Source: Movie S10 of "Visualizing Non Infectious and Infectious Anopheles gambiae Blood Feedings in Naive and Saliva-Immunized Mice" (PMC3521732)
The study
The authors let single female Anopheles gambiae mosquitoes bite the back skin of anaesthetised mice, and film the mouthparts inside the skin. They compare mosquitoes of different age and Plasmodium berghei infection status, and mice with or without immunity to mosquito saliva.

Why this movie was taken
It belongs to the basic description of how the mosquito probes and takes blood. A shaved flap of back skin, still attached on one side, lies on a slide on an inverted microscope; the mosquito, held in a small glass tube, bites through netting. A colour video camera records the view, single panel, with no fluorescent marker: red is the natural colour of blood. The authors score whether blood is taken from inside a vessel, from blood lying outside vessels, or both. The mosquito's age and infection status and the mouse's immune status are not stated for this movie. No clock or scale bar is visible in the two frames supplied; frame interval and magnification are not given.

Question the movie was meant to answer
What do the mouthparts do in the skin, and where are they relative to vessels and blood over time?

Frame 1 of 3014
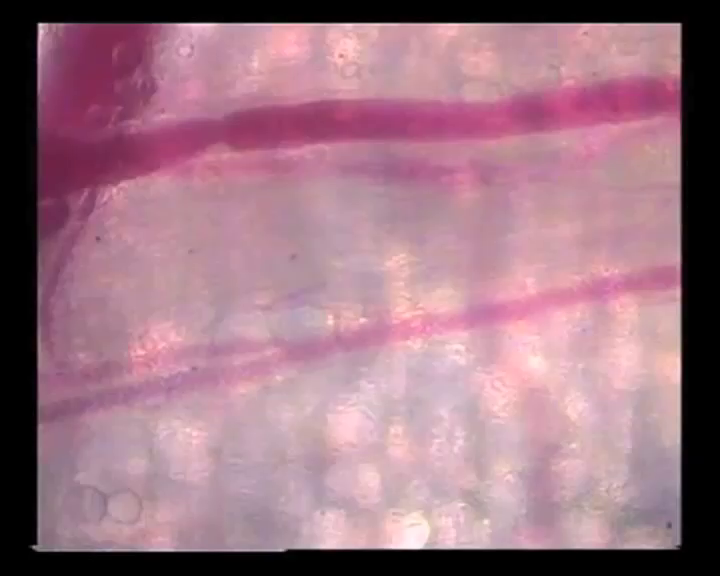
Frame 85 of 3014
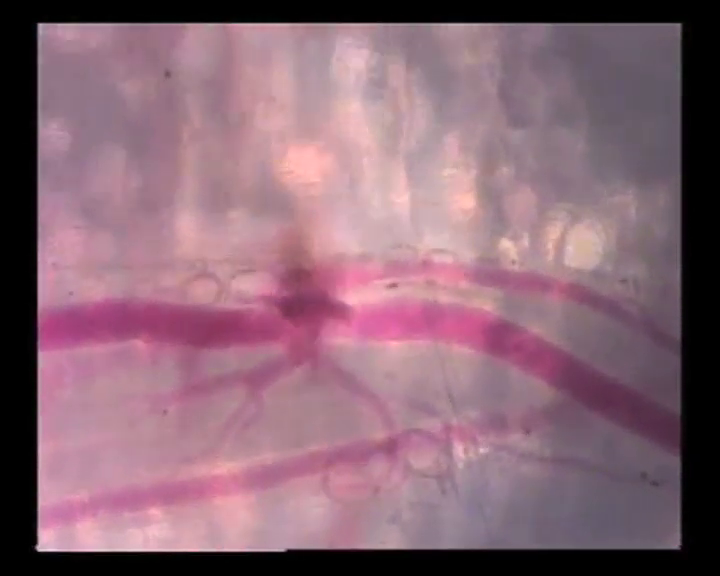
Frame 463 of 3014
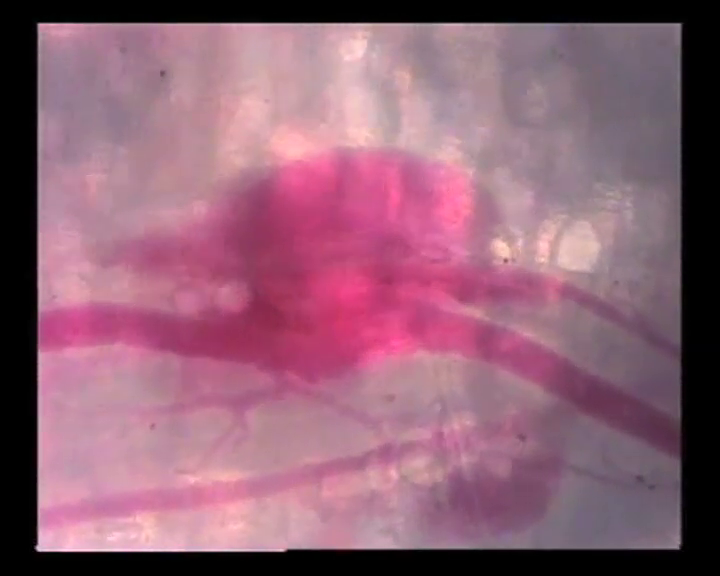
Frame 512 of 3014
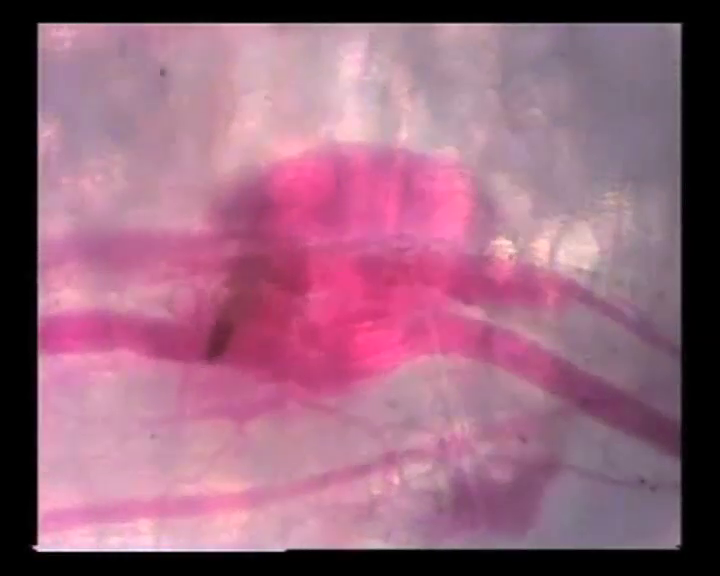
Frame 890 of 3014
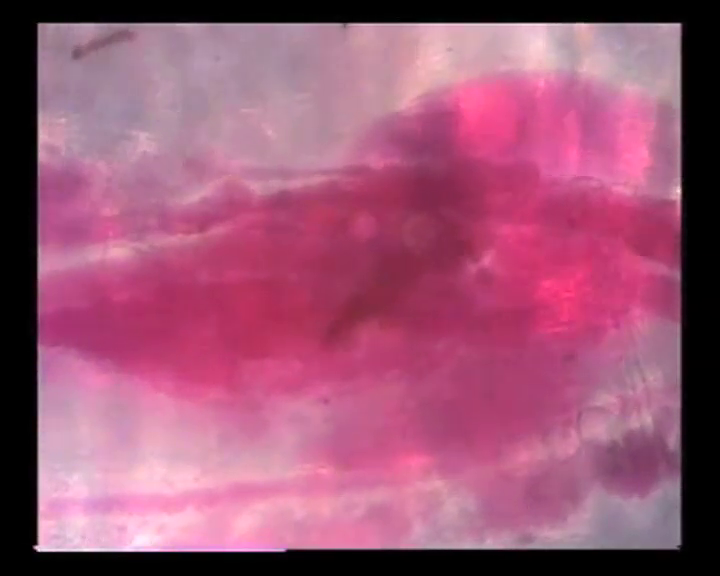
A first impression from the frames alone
Reversible local collapse of the trunk could be suction, not only compression. At 173 the trunk thins to a strand where a short dark spike meets it, while the vessel to either side stays filled; by 345 it is wide again. The notes attribute this to pressing or dragging. A collapse confined to the spike would also be expected if a stylet opening in or against the lumen drew blood faster than it was resupplied, making this the best early candidate for brief intravascular intake. Blood loss through the leak is a third option. The long shaft passing beyond the vessel makes mechanical indentation a serious competitor.

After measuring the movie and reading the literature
Probing mouthparts briefly dent a blood vessel's wall
In one event in one movie, one wall of a small mouse skin vessel was dented to less than half its width and sprang back, roughly together with a dark spike beside it, which fits pushing or pulling better than sucking, although sucking was not ruled out.

Was a vessel that thins beside the mosquito's mouthparts sucked or pushed? The decisive tests could not be run: pump-rate pulsing, red-cell speed, and the same measurement on a known suction collapse (Movie S7 is not available). The verdict rests on shape and timing in one event.

The thinning is real. After registration on the branch junction below the trunk, lumen width at the spike fell from 31.5 px at frame 139 to 13 px at 169 and was 31 px at 199. It lasts about 50 frames, ending long before 345, with no cut inside it.

The wall on the spike's side moved about 22 px down and back. The far wall stayed nearly fixed, though this is partly built in because the registration sits on branches attached to it. The left flank read 27-40 px with no comparable dent. Most of the dent lay within 30 px left of the spike, with mild narrowing to about 55 px at its deepest. The right side is hidden by spilt blood.

Spike tip, read by eye in shuffled and offset crops, and wall moved down and up together: r=0.90 over 12 frames, 0.72 for frame-to-frame changes. These points come from one rise and fall and are not independent. Some of the evidence goes the other way. Between 145 and 151 the wall moved 7 px while the tip read as still, and between 151 and 157 the tip moved 9 px while the wall went slightly back. The wall one sample ahead of the tip fits almost as well (0.87) as no lag, and better than the wall behind (0.62). So the strict refuting test for suction is not fully met, and a pure push is not shown; wall and spike may be carried together by tissue. My automatic tracker failed.

A pale band lies between tip and red column, and the shaft tip is well left of the dent. The trunk reopens with the shaft still across it, so the dent goes with the spike, not the whole shaft. The spike's identity is unknown; a separated stylet, as in Movie S2, or a taut tissue edge would both fit.

The source paper reports suction collapse in Movie S7 and Fig 3B-E, where a long stretch is thin around a perpendicular tip. It presents S10 only as pool feeding.

None of 4 other movies opened shows a clear equivalent, and 1 of 3 contact episodes in this movie was measurable. I keep mechanical denting as most likely (about 0.70) for this single event, with suction about 0.10. Interest is low.

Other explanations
1) Suction by an opening in or against the lumen (about 0.10). FOR: collapse by suction is reported in this preparation; wall moved 7 px at 145-151 with the spike read as still. AGAINST: the dent is local and one-sided whereas Fig 3B shows a long thinned vessel around a perpendicular tip (a still figure, not measured); the tip appears outside the red column; the shaft tip is elsewhere. Seen in projection, so depth is unknown. 2) Blood loss through the leak (about 0.07). FOR: haematoma grows beside the site. AGAINST: the pool is larger after reopening and the left flank is not similarly narrowed; my leak-area measure was saturated and does not test it. 3) A pale plug or clot displacing red blood (about 0.07). FOR: pale band in the notch. AGAINST: gone within about 50 frames, moving with the spike; the paper's white area persists. 4) Artefact of shadow or focus (about 0.03): sharp displaced edge argues against it. About 0.03 is left for anything else.

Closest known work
Nearest paper opened: PMC3521732 (the source). Same preparation; reports suction-driven collapse of the vessel wall in capillary feeding, flexible and separating stylets, and vessel damage in probing. What is left as new is only a measured, local, one-sided, reversible dent in one probing event. Seen as search openings only, not opened: PMC13568499 (sand fly mouthparts and pool feeding by intravital microscopy) and PMC4625056 (labrum movement toward vessels). Gordon and Lumsden, cited in the source, not opened. Searches 28-30, 37, 38 showed no paper measuring vessel indentation by mosquito stylets; they match titles and abstracts only.

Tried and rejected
Automatic spike-tip tracking lost the tip in most frames; its correlations (0.73 with the edge, 0.18 for changes) are not used. Haematoma area was nearly saturated (0.73-0.96) and uninformative. Widths right of the spike ran into the haematoma. Pump rhythm: not testable, only every sixth frame is kept and no frame interval is given. Red-cell velocity: not attempted, cells not resolved. Positive control for suction (Movie S7): not available. Second episode 349-409: tip at or over the trunk with a pale rim, no clean width. First press: columns 195-205 read 23-24 px at 91 against 32 at 97, but a dark blob overlies them.

